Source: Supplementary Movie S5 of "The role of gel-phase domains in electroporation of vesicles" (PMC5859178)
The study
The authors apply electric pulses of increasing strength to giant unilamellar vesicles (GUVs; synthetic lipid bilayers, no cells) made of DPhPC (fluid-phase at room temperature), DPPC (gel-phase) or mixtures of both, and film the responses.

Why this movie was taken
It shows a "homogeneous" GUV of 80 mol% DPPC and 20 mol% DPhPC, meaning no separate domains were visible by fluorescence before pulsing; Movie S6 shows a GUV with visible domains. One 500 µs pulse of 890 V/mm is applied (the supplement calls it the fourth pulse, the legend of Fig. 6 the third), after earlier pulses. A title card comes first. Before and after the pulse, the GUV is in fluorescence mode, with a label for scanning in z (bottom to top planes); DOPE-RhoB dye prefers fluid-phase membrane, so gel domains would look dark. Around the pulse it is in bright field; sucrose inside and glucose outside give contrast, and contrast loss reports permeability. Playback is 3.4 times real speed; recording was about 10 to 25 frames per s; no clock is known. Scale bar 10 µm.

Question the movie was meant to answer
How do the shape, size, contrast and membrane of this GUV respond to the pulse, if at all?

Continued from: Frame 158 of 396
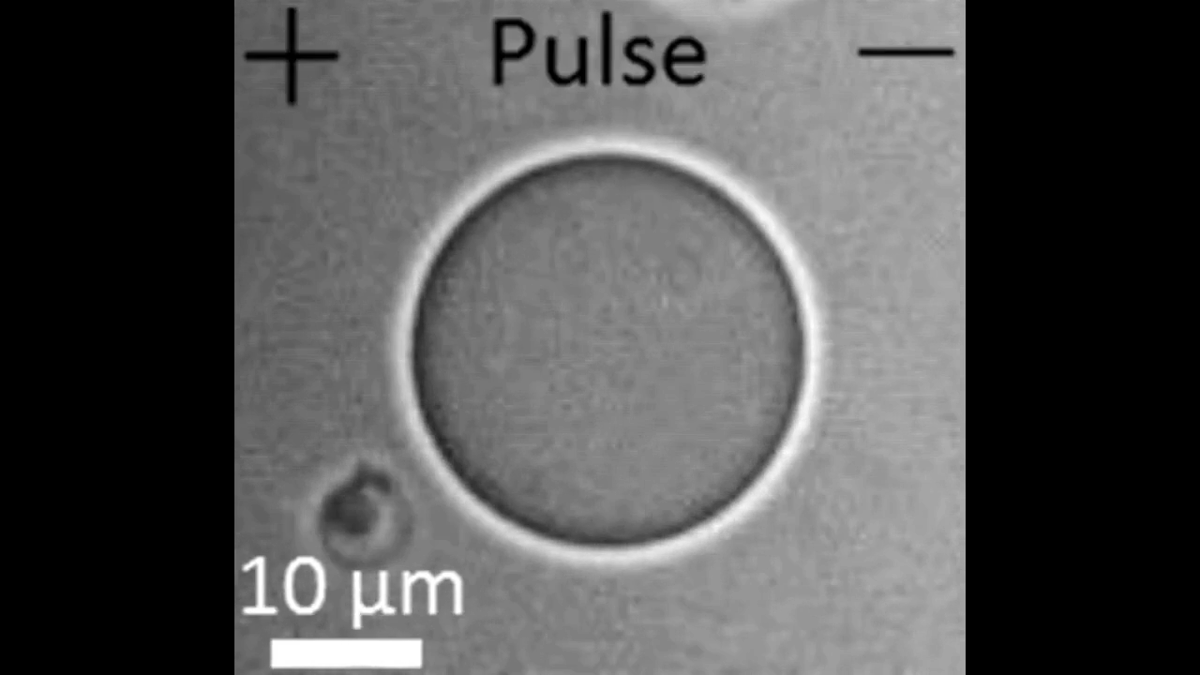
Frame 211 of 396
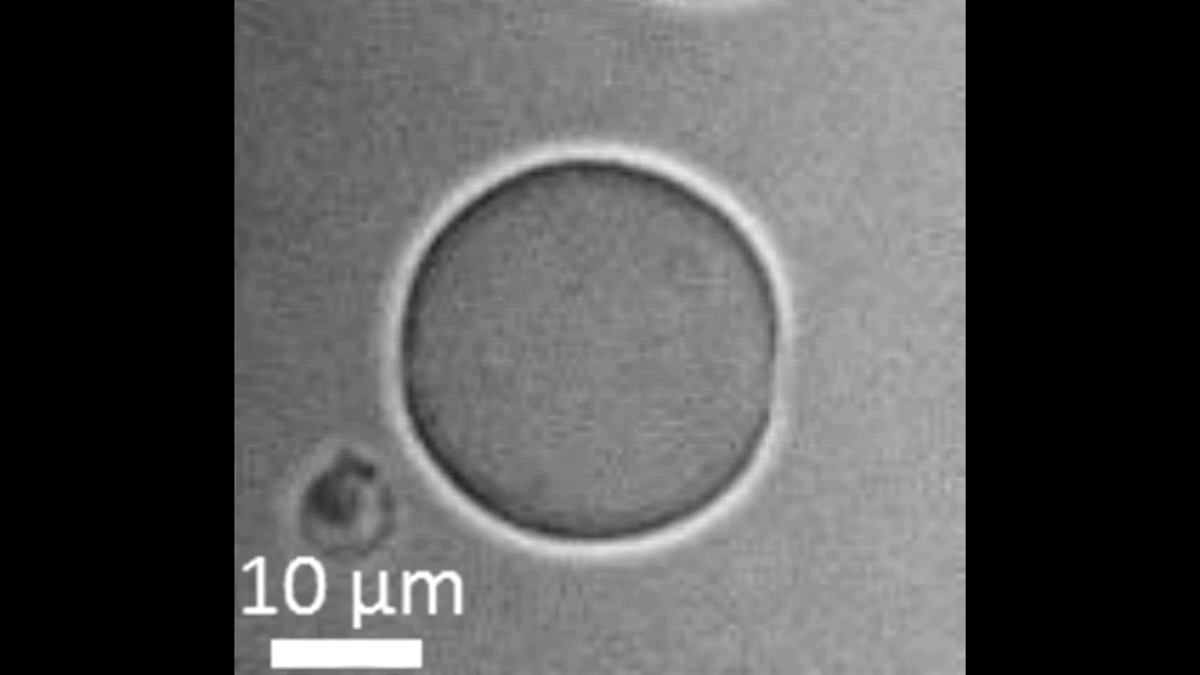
The pulse has opened the bilayer at both poles facing the electrodes, where the induced voltage should be greatest. The sharp sugar-contrast rim breaks or fades there, over about 5 µm on the negative-electrode side and about 2 µm on the positive side, while the membrane between the poles stays intact. So the pores are large enough to resolve, unlike the tiny ones I had considered. The shell, circular until now, is also about 3% longer along the field than across it, probably a residue of stretching by electric stress. It jolts about 1.2 µm toward the positive electrode, but its neighbour does too, so that is bulk motion or a shared electric drift. The image is then held still, so it gives no pore lifetime.

Once motion resumes, most of the elongation has gone and the gap toward the positive electrode has closed optically. The opposite pole remains flattened with a weak edge, suggesting incomplete repair or a stiff, gel-rich scar that fluid flow cannot round off. The vesicle has also shrunk, from about 13 to 12.5 µm in radius, probably expelling fluid through the pores while losing or folding away membrane; no shed lipid is visible. The interior stays darker than the bath, so the sugars have not fully mixed, though smaller pores may still leak.

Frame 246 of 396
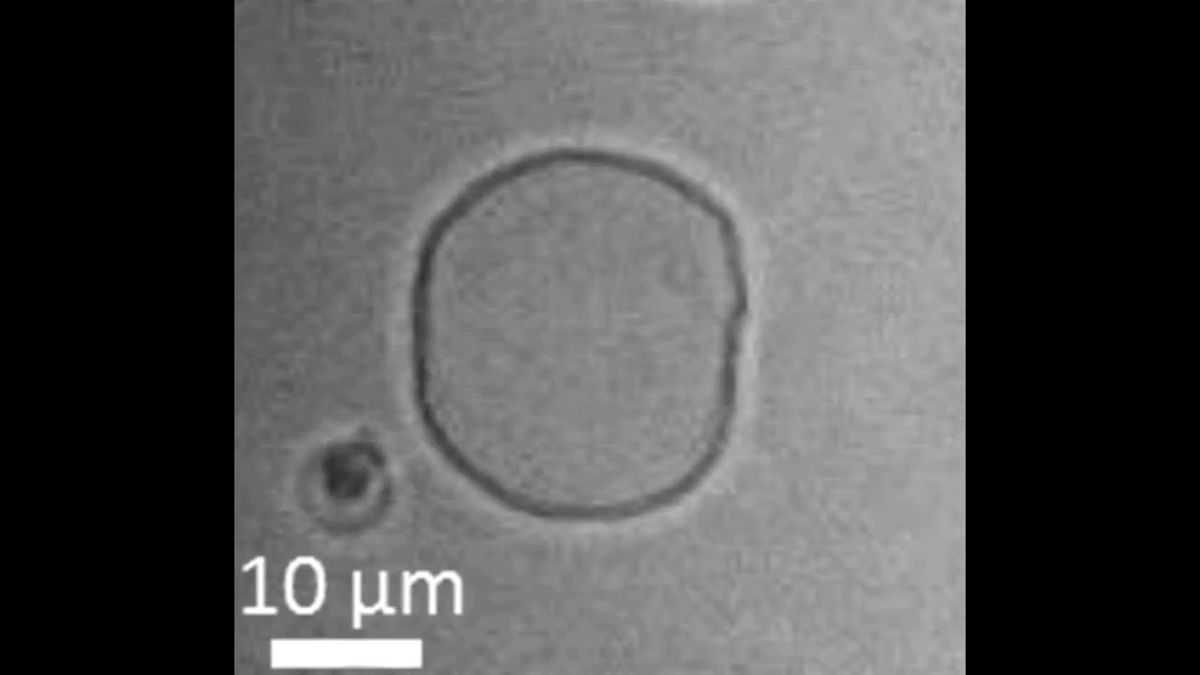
The bilayer has stayed permeable after the pulse, and its sugars are now mixing with the bath. The interior brightens until it nearly matches the outside, and the sharp rim becomes a thin dark line; most of this happens early in the interval. A slight focus shift may soften the rim, but it would not equalise the interior. The optical closure at the positive-side pole that I noted earlier was therefore not proof of resealing. With no gap resolved, the leak probably runs through smaller pores or cracks, at an unknown site.

The shell also deforms lastingly, narrowing along the field axis from about 25 to 22 µm but only slightly across it. Both poles flatten between blunt corners, and a small kink sharpens on the negative side. A fluid membrane would normally round up, so the gel-rich shell is probably buckling as fluid leaves and damaged poles contract. Its height in z is unseen, so the volume loss cannot be measured.

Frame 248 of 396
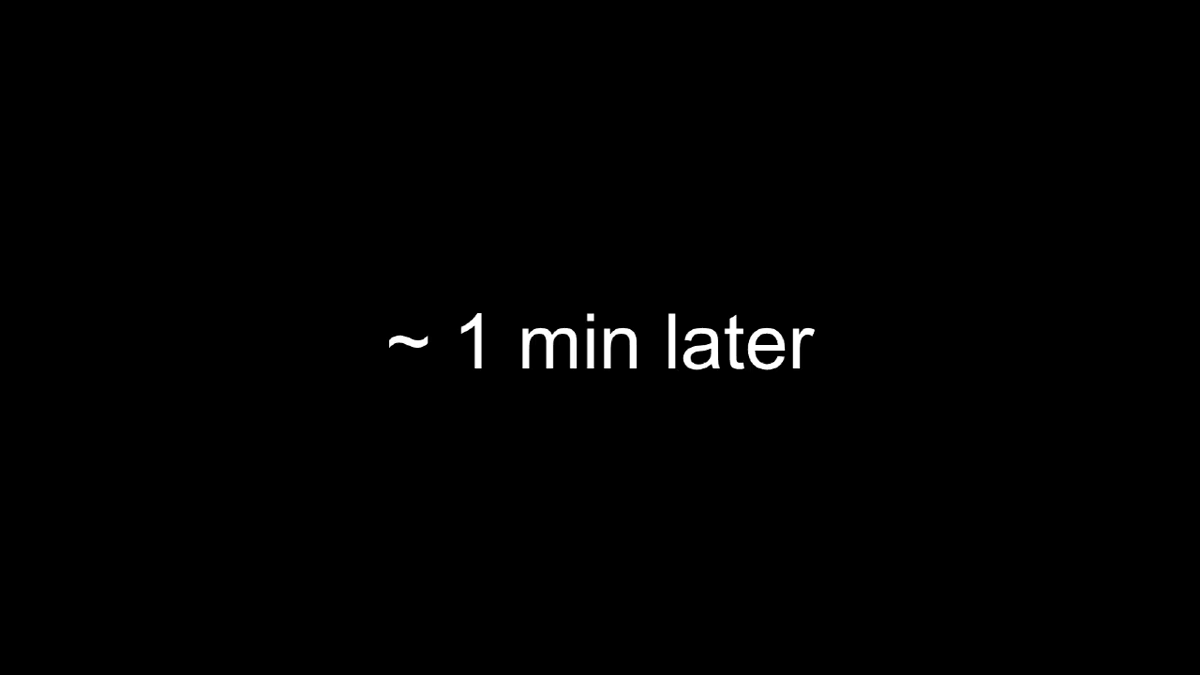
The vesicle does not change before the recording breaks. In its last bright-field view it keeps its flattened poles, the small kink on the negative-electrode side and nearly equalised sugars, so the buckled form is not visibly relaxing at that point. The card then skips about a minute in which the membrane went unobserved.

That gap is long compared with the relaxation of a fluid vesicle, whose visible pores usually reseal within roughly 10 to 50 milliseconds, after which the shape rounds up (PMC6544639; PMC8188222). Lipids in gel DPPC move far more slowly than in a fluid bilayer, so micrometre-sized cracks or folds could persist. If the next view still shows flat poles or a kink, that would favour a stiff, gel-locked shell; a round outline would favour slow healing. DOPE-RhoB fluorescence, if it follows, could show gaps or folds that bright field left unresolved, though it cannot report sugar leakage.

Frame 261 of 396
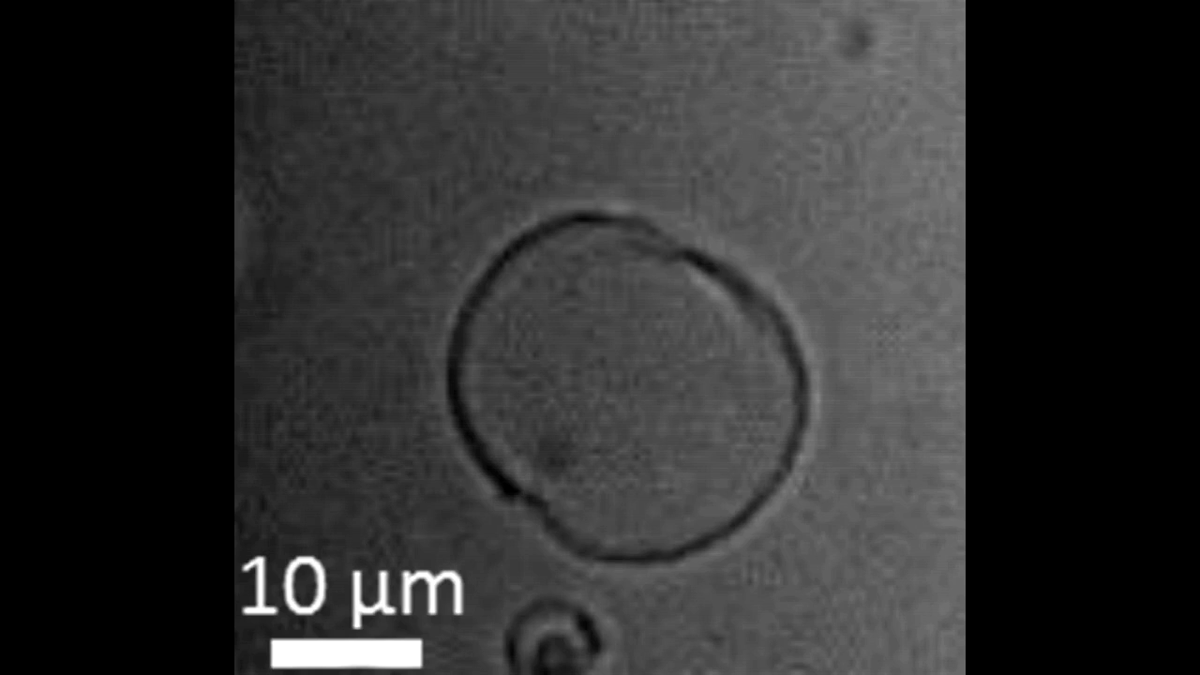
The gel-rich shell has kept its damage rather than healing. About a minute after the last view, the vesicle is still closed in outline but carries two sharp wrinkles on nearly opposite sides. At one, the rim splits into a double line, as if one sheet were folded inward or overlapping the next; at the other, it steps abruptly inward. It spans only about 20 µm between these sites, against roughly 24 µm across them, so the flattening remains. The wrinkles now lie oblique to the original field axis, but what looks like the same neighbour has swung round the vesicle by about 45° in the same sense, at an unchanged distance of about 18 µm. The flattened axis has turned by a similar 45 to 55°. So the shell and its surroundings probably turned together in the image during the unseen minute, and the wrinkles are most likely the two damaged poles, the double-lined one on the former negative-electrode side.

The interior now matches the bath, so sugar mixing is essentially complete. That records past leakage and cannot show whether pores remain open. A tense fluid vesicle would have rounded up; here slow gel lipids probably lock the folds, although the lost volume also leaves slack membrane. A faint spot inside could be out-of-focus lipid or debris.

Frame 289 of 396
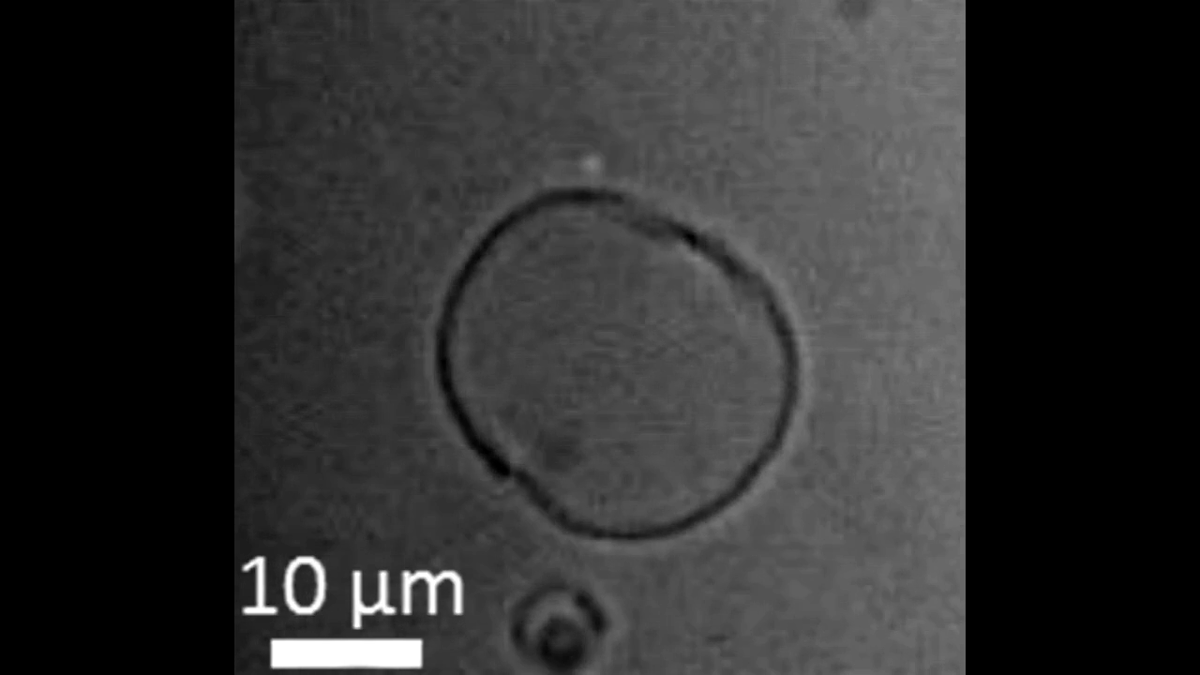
The gel-rich shell holds its damaged shape. Both wrinkles stay at the same sites on the rim, the vesicle neither turns nor rounds up, and its width remains about 24 µm. It drifts nearly 2 µm, broadly along with its neighbours, so bath flow or stage movement is more likely than recoil. The folded side looks slightly tighter, its double line closing toward one dark edge, but a small tilt or focus change could do this, so it is not evidence of repair. A fluid bilayer's thermal undulations and tension would tend to erase such kinks; their persistence strengthens the case for gel-locked folds.

The dark spot inside stays nearly fixed in the image while the shell slides past it, so it is probably debris on the optics or chamber floor, not displaced lipid.

A small particle comes into view just outside the rim and wanders, probably by Brownian motion. It could be shed lipid or passing debris; no tether or release is visible.

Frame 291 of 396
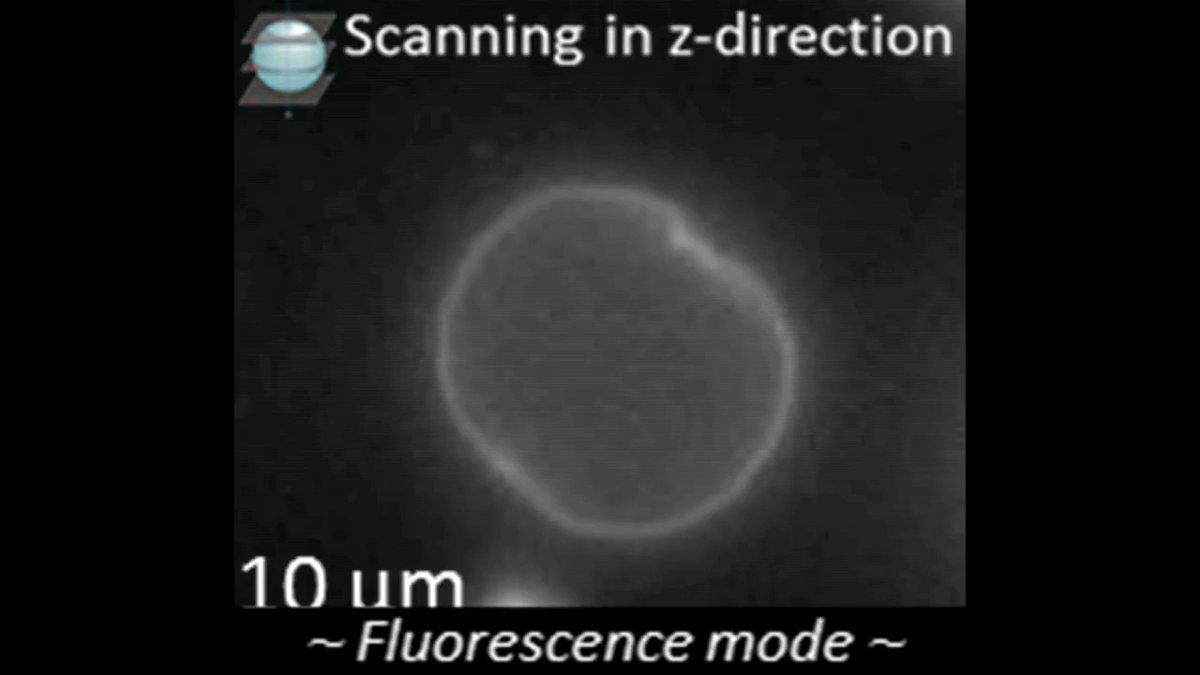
The pulsed shell remains a closed bilayer in this plane, and its main wrinkle is made of continuous, dye-bearing membrane. DOPE-RhoB follows the whole rim with no dark break, so no micrometre-sized hole is open here, though smaller pores or gaps in other planes could persist. At the sharper wrinkle the dye traces an inward notch and is brightest just beside it, which probably means folded or overlapping membrane stacked in the light path. Local enrichment of fluid lipid, which the dye prefers, could also contribute.

The opposite site looks flat and slightly brighter rather than stepped, so its fold may be shallower in this plane; the changed imaging mode does not show healing. The rest of the rim has no resolved dark patches, so the pulse has not visibly separated gel from fluid lipid here.

The dark spot inside has no fluorescent counterpart, which fits debris better than displaced dyed lipid.

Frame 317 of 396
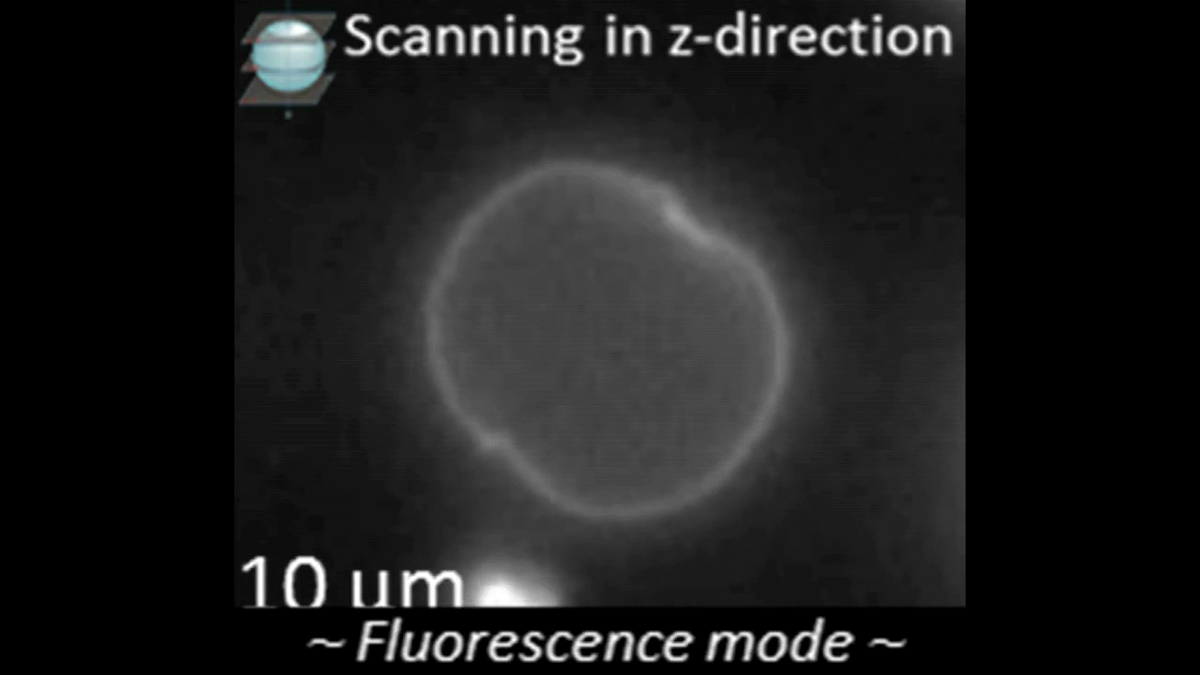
The pulsed shell carries folds at both damaged sites, and these folds extend through depth rather than being confined to one plane. As the focus moves, the site that looked flat in my last note turns into a small bright step in the rim. This supports a fold that is shallower in the earlier plane and suggests the shell did not flatten or heal there. The larger notch persists throughout, with DOPE-RhoB brightest along it, as expected for overlapping membrane. The dye crosses both sites without a resolved gap, but unresolved pores could remain.

The section widens by no more than about 1%, so the focus is probably still near the equator, and the far caps remain untested. No dark gel patch appears.

A small dyed particle briefly touches or overlaps the rim, moves away and fades. Its dye makes it probably lipid, perhaps the wanderer seen in bright field. It was absent at that site just before and left no mark on the rim, so shedding is not shown.

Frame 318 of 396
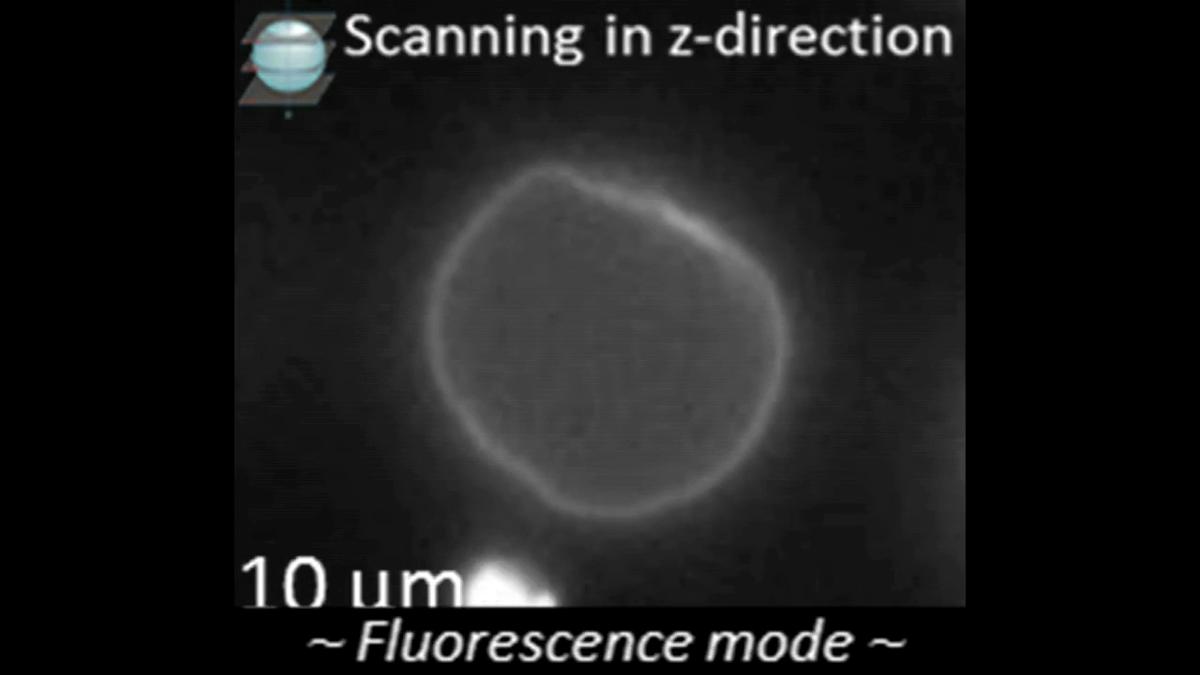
The folded shell has probably not reshaped. The focus has jumped to another depth, exposing a different section of the same damage. In a single step the compact neighbour becomes larger and sharper, and since such neighbours came into focus in the lower half during the first scan, this plane is probably lower. The section keeps its width of about 24 µm, so the two planes may lie on either side of the equator. Real deformation during an unmarked gap cannot be excluded.

At this depth the larger notch opens into a long, nearly straight facet ending in a blunt corner, still brightest near the former notch, probably from overlapping or obliquely viewed membrane. The opposite step becomes a shallow flat. Each wrinkle therefore seems to be part of a broader buckled facet, as expected when a stiff, gel-rich sheet bends along creases rather than rounding up. DOPE-RhoB remains continuous, with no resolved hole or dark gel patch here; unresolved pores remain possible.

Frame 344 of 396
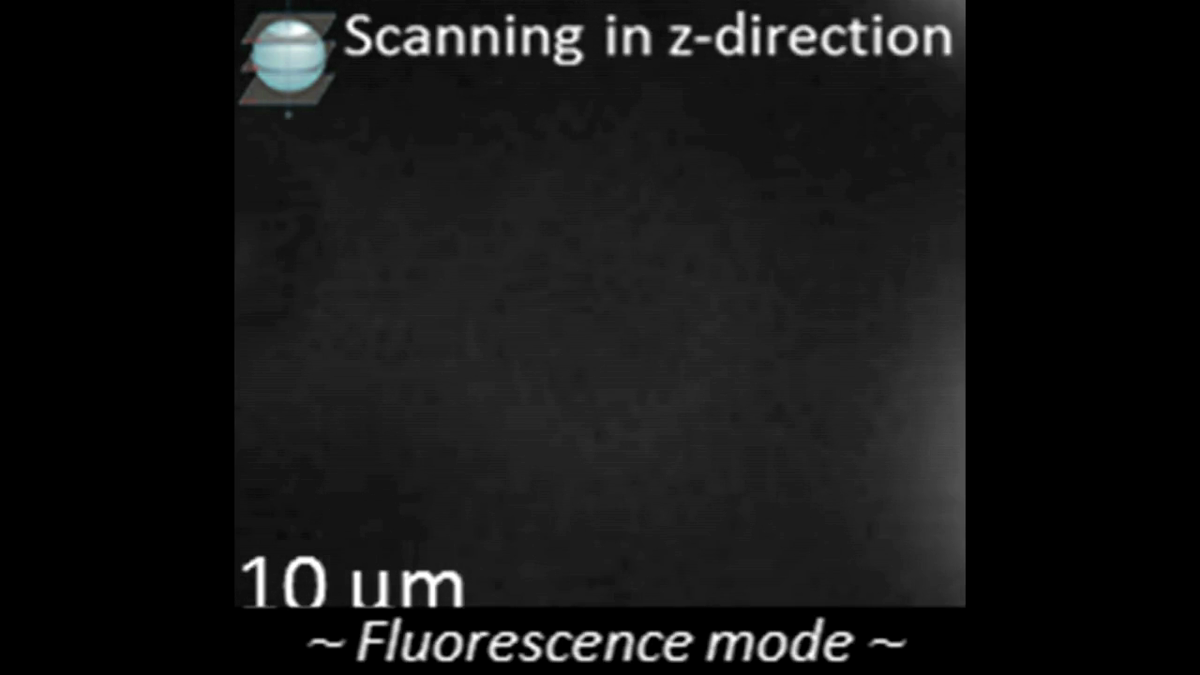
The shell's damage is concentrated on its electrode-facing flanks and dies away toward one vertical cap. As the focus moves to that cap, the long facet proves to be ruffled, with several small creases rather than one smooth bend. It then narrows to a sharp notch, while the opposite flat becomes a step. Both indentations are faint when the section is about 17 µm wide, and by about 15 µm the ring is nearly round.

This fits electroporation: induced voltage is greatest at the poles facing the electrodes and near zero at the vertical caps, so the cap was probably spared and the stiff flanks crumpled. DOPE-RhoB stays continuous, with no resolved hole or dark gel patch, until the cap becomes a diffuse spot and then passes out of focus; its tip is too blurred to test. The shell has not dissolved.

Which cap this is remains unclear, because neighbours focus at different depths; that weakens my earlier placement of the starting plane in the lower half.

